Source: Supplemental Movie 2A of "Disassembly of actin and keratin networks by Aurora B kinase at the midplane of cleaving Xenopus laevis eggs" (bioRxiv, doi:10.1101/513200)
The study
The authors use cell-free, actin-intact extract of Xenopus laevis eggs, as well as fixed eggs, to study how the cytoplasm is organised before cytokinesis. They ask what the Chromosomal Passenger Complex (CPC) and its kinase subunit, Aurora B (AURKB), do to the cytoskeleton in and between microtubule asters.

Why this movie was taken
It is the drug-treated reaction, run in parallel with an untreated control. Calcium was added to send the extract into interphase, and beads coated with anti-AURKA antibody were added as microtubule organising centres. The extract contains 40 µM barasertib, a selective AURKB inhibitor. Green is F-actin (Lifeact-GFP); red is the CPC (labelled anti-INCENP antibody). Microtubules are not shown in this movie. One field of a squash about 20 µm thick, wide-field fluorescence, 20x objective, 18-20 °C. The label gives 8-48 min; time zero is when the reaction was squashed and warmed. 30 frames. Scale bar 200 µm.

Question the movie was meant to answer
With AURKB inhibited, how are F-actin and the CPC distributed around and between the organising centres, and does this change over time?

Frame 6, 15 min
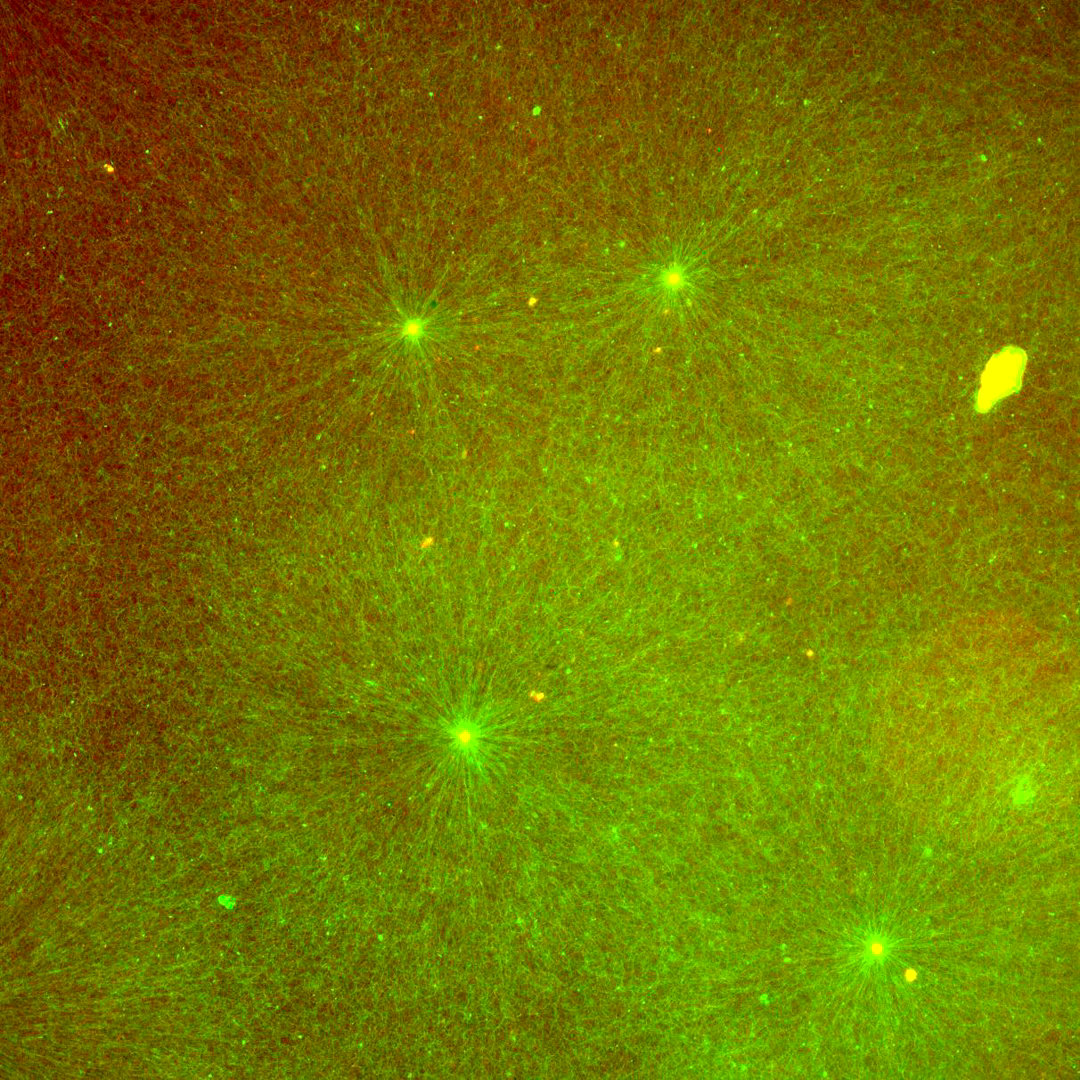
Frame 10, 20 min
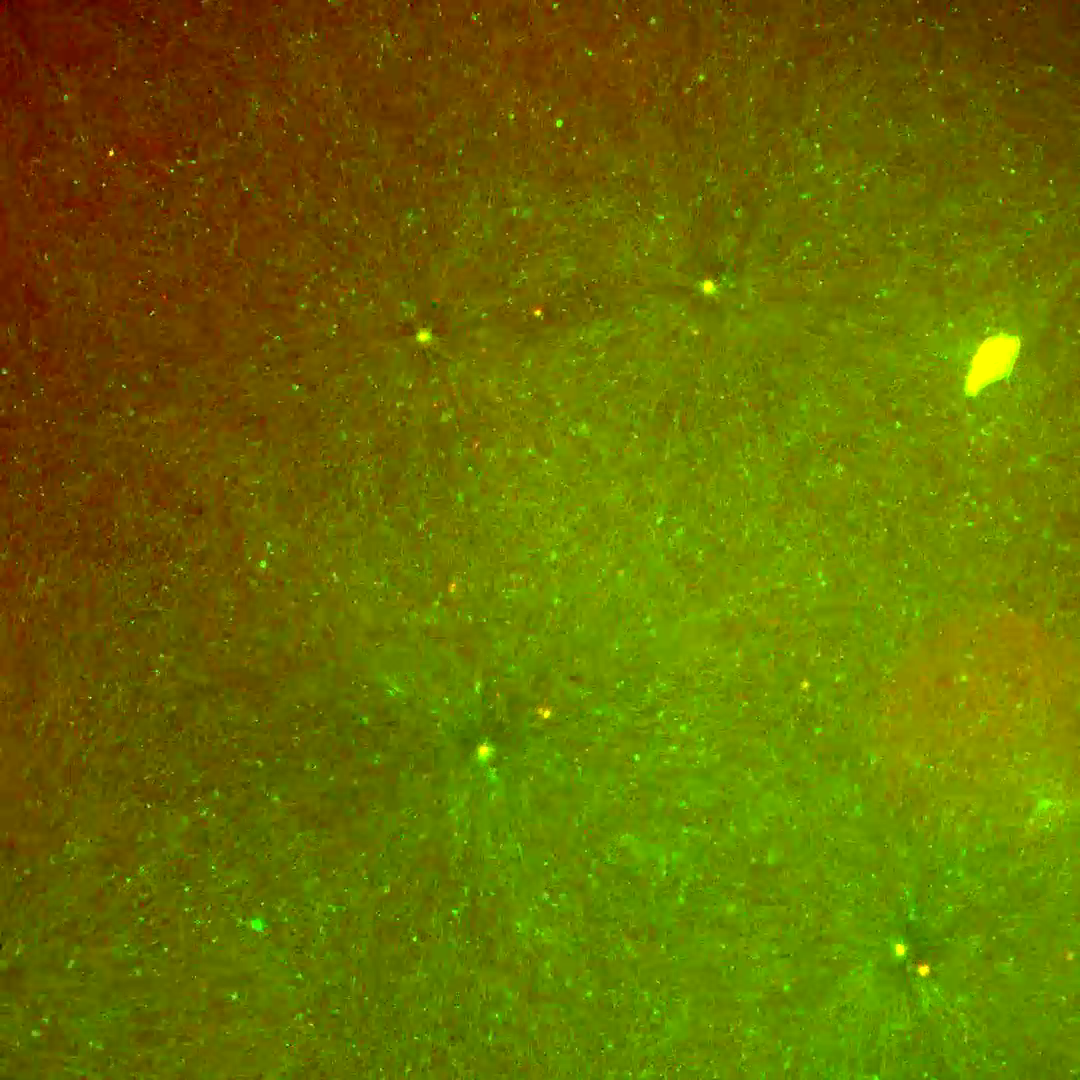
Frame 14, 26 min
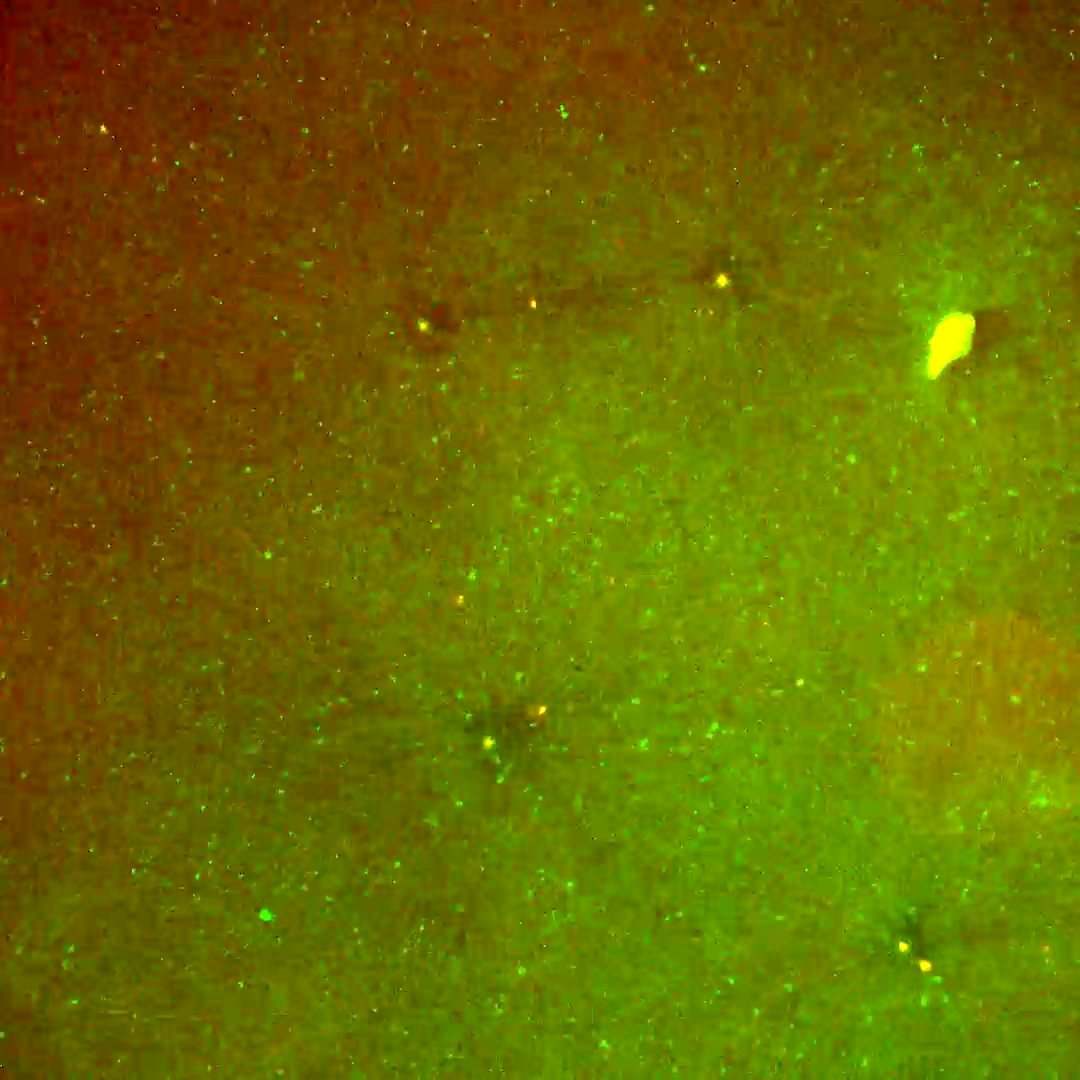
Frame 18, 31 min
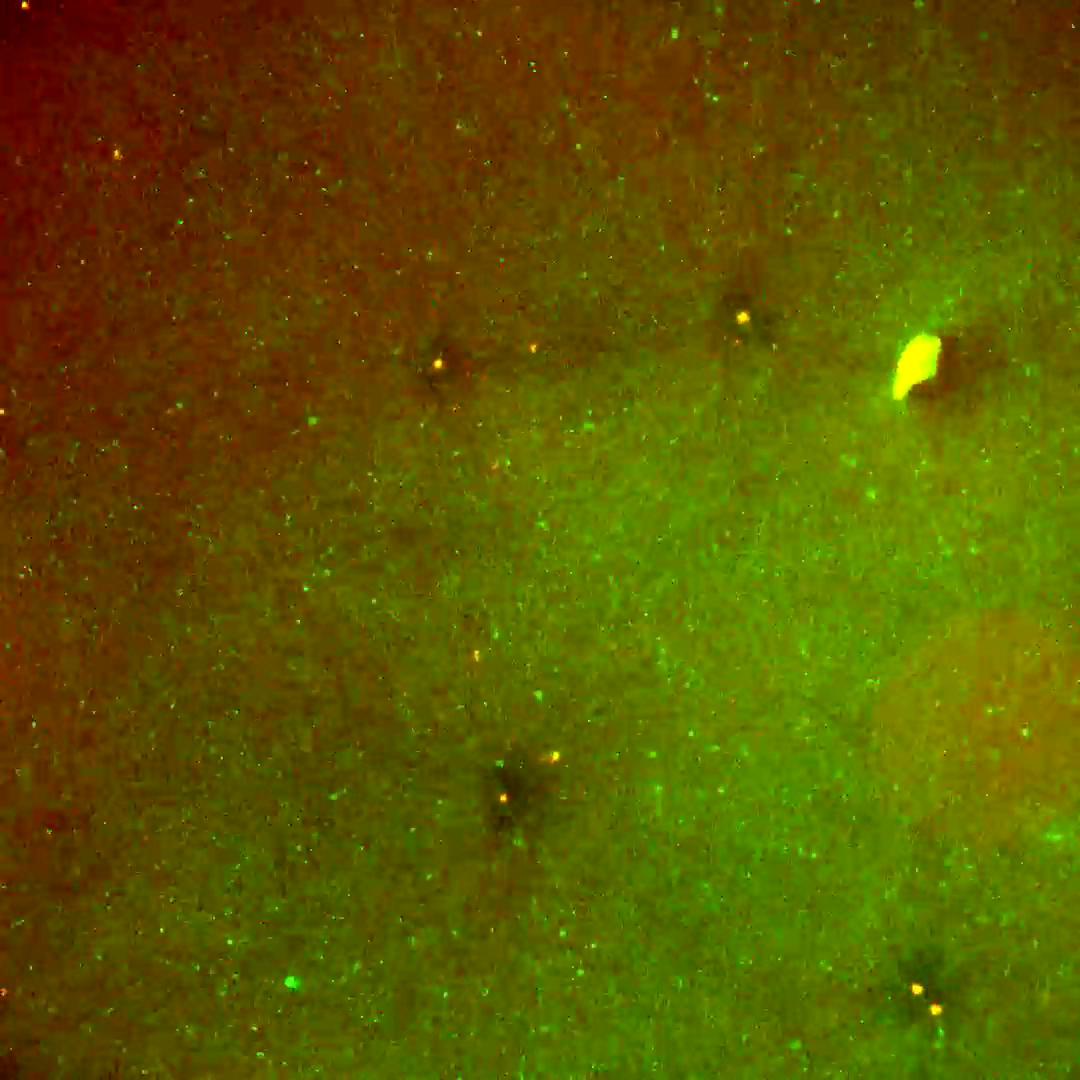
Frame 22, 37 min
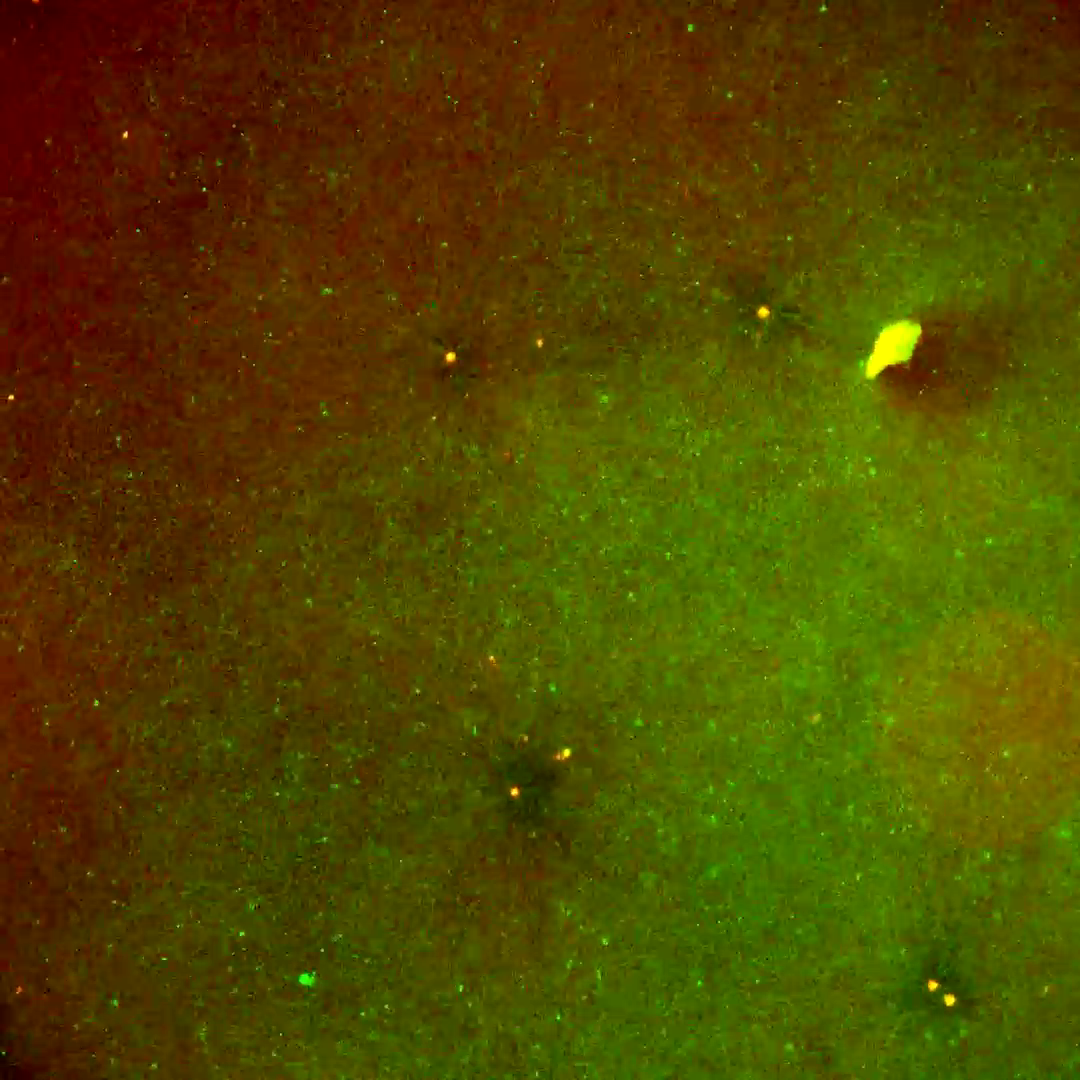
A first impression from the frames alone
F-actin gathers around the clump before an actin-poor gap opens on its far side and it advances: possible shell rupture instead of, or as well as, dynein pulling. Seen: a diffuse F-actin-rich zone surrounds the clump by about 18-23 min, before any wake. At 25-26 min an actin-poor gap opens only on the side away from the aster. The clump then advances toward the upper right bead with dense F-actin ahead of it. This is the reverse of an actin comet tail, where actin would lie behind. Inference: the clump may nucleate or collect a contractile actin shell that breaks on its far side, so the network retracts with the clump toward the aster. The aster could bias which side breaks. The notes mainly weigh dynein pulling; this order of events fits a contractile symmetry break too. Glow from a very bright object may add to the early halo.

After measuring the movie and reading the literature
Clump dragged toward aster leaves actin-poor wake
In one frog-egg extract reaction, a large piece of debris began closing on a microtubule aster as microtubules reached it, gathered actin around itself, and left an actin-poor wake behind; local motion looks more like one object pulled through a gel than a contracting actin shell bursting, but the motor was not tested.

The decisive tests, blocking dynein, myosin or F-actin, cannot be run on these files, and there is one clump. The mechanism below is inference.

A bright clump of debris or aggregate lies about 300 µm from the upper right bead in the barasertib reaction. The first reader proposed that a contractile actin shell forms round it, breaks on the far side, and lets it advance.

The actin features are real. Lifeact beside the clump is at or below background until about 15 min and 16-17% above it at 18-19 min, when none of 150 random sites matches it. The clump was saturated earlier without this ring, so glare is not the main cause. From 23-26 min actin falls on the side away from the aster only.

The order is partly wrong. Clump and bead start closing at 13.5-15 min, about when growing microtubules reach the clump. Early closure is largely aster motion; the clump's own leftward run starts at 20-22 min, after the halo but before the gap, and does not speed up when the gap opens.

Local motion separates the readings best. At 18-20 min, 23 actin puncta ahead of the clump flowed outward toward it at 8.8 µm per frame while it stayed nearly still, so gel may crowd onto its leading side. At 20-23 min the clump moved 11.5 µm per frame toward the bead; 32 puncta ahead, 6 behind and 66 on the flanks moved about 0-1.3. There was no all-round inflow. A contracting shell with its surrounding network retracting does not predict this; an object pulled through the gel, leaving a hole, does. Against certainty: only 14 actin puncta could be tracked when the halo began, material closest to the clump is masked, an earlier looser tracking gave a different answer just ahead, and the halo also covers the flanks. Rear tubulin falls slightly earlier than actin, but within field variation.

Two comparison objects help only weakly. Another F-actin focus with its own halo stayed 198 to 176 µm from its bead. The clump in the control movie neither moved nor gained a halo, but may be stuck.

The nearest opened paper found dynein-coated beads starting inward when engulfed by asters, at about 12 µm/min with actin intact. New here is one much larger object with an actin-rich surround and wake. Actomyosin contraction around aggregates is known in Xenopus droplets and could contribute. Figure 1B shows the clump without comment; Figure 2C, the parallel keratin reaction, shows none.

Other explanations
1. Contractile actin shell that ruptures on the far side (first reader): about 8% as main driver. For: a nearly all-round halo does precede the one-sided gap and the clump's own leftward run. Against: no acceleration at gap opening; no all-round inflow, with radial inward medians at frames 10-12 of 1.9, 2.5, 0.0 and 0.8 µm/frame and at 12-15 of 1.9 ahead and 0.0 behind and on both flanks; surrounding actin does not travel at clump speed. At frames 8-10 flow is mostly one-way (inward 9.1 ahead, 4.1 and 0.0 on flanks, outward 4.6 behind, n=4). One other F-actin focus in the field (1 of 1) keeps a ring of about 1.0-1.25 over frames 2-20, but stays 198 to 176 µm from its bead with no gap visible; it is a different, green-only object, so not a strict control. Retraction closer than about 36 µm to the clump centre, inside the tracking mask, is not tested.
2. Mixed: aster pull plus myosin contraction or local actin assembly at the clump. About 20%. For: halo starts before much clump displacement and covers flanks. Against: no direct sign; myosin not imaged.
3. Drift or bulk squash flow alone. About 5%. Beads drift right, but the clump moves opposite after frame 10 and outruns nearby puncta.
4. Glow or display scaling alone: about 2% for halo and gap onset; scaling does exaggerate late wake depth.
5. CPC-type clearing in the wake: below 2%; barasertib present, no CPC enrichment near it.

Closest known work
Nearest, PMC7759381 (Pelletier et al. 2020; opened; same laboratory and system): dynein-coated 2.8 µm beads start inward when engulfed by the aster, 0.2 ± 0.1 µm/s with F-actin intact, 0.7 ± 0.2 with it fragmented; organelles show a burst at the aster periphery; networks co-move. Same: onset on contact, direction, order of speed, F-actin as drag. Left as new: one uncharacterised object of about 1280 µm², under barasertib, with an actin-rich surround and an actin-poor wake, not described in the passages read.
PMC7173961 (Ierushalmi et al. 2020; opened, passages): contracting actomyosin in Xenopus extract droplets gathers particulates into an aggregate ringed by dense actin that can move to one side; the centring weakens in interphase. Differs: confinement and boundary attachment, no organising centre.
Not opened, listing only: PMC2738636 and PMC3996625 (actin gel or cortex symmetry breaking); PMC3698173 (dynein cargo transport centring centrosomes).

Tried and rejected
Glow as the source of the halo. Pure drift. Grid PIV of the actin channel: low correlation up to frame 17, not used. First puncta tracking replaced by two-way-checked tracking; its +9.2 µm co-advance of actin just ahead was not reproduced and is withdrawn. Tubulin halo: 1.08-1.11 at frames 8-9 but within null, not claimed. Rear tubulin dip is within null in amplitude, kept only as supporting. Automatic wake area failed at frame 30. Small-spot comparison: the lower-right bead and spot track merged, unusable; the lower-left bead track is noisy. Null sites for the control clump ring became invalid after frame 14, so only frames 2-11 are used.

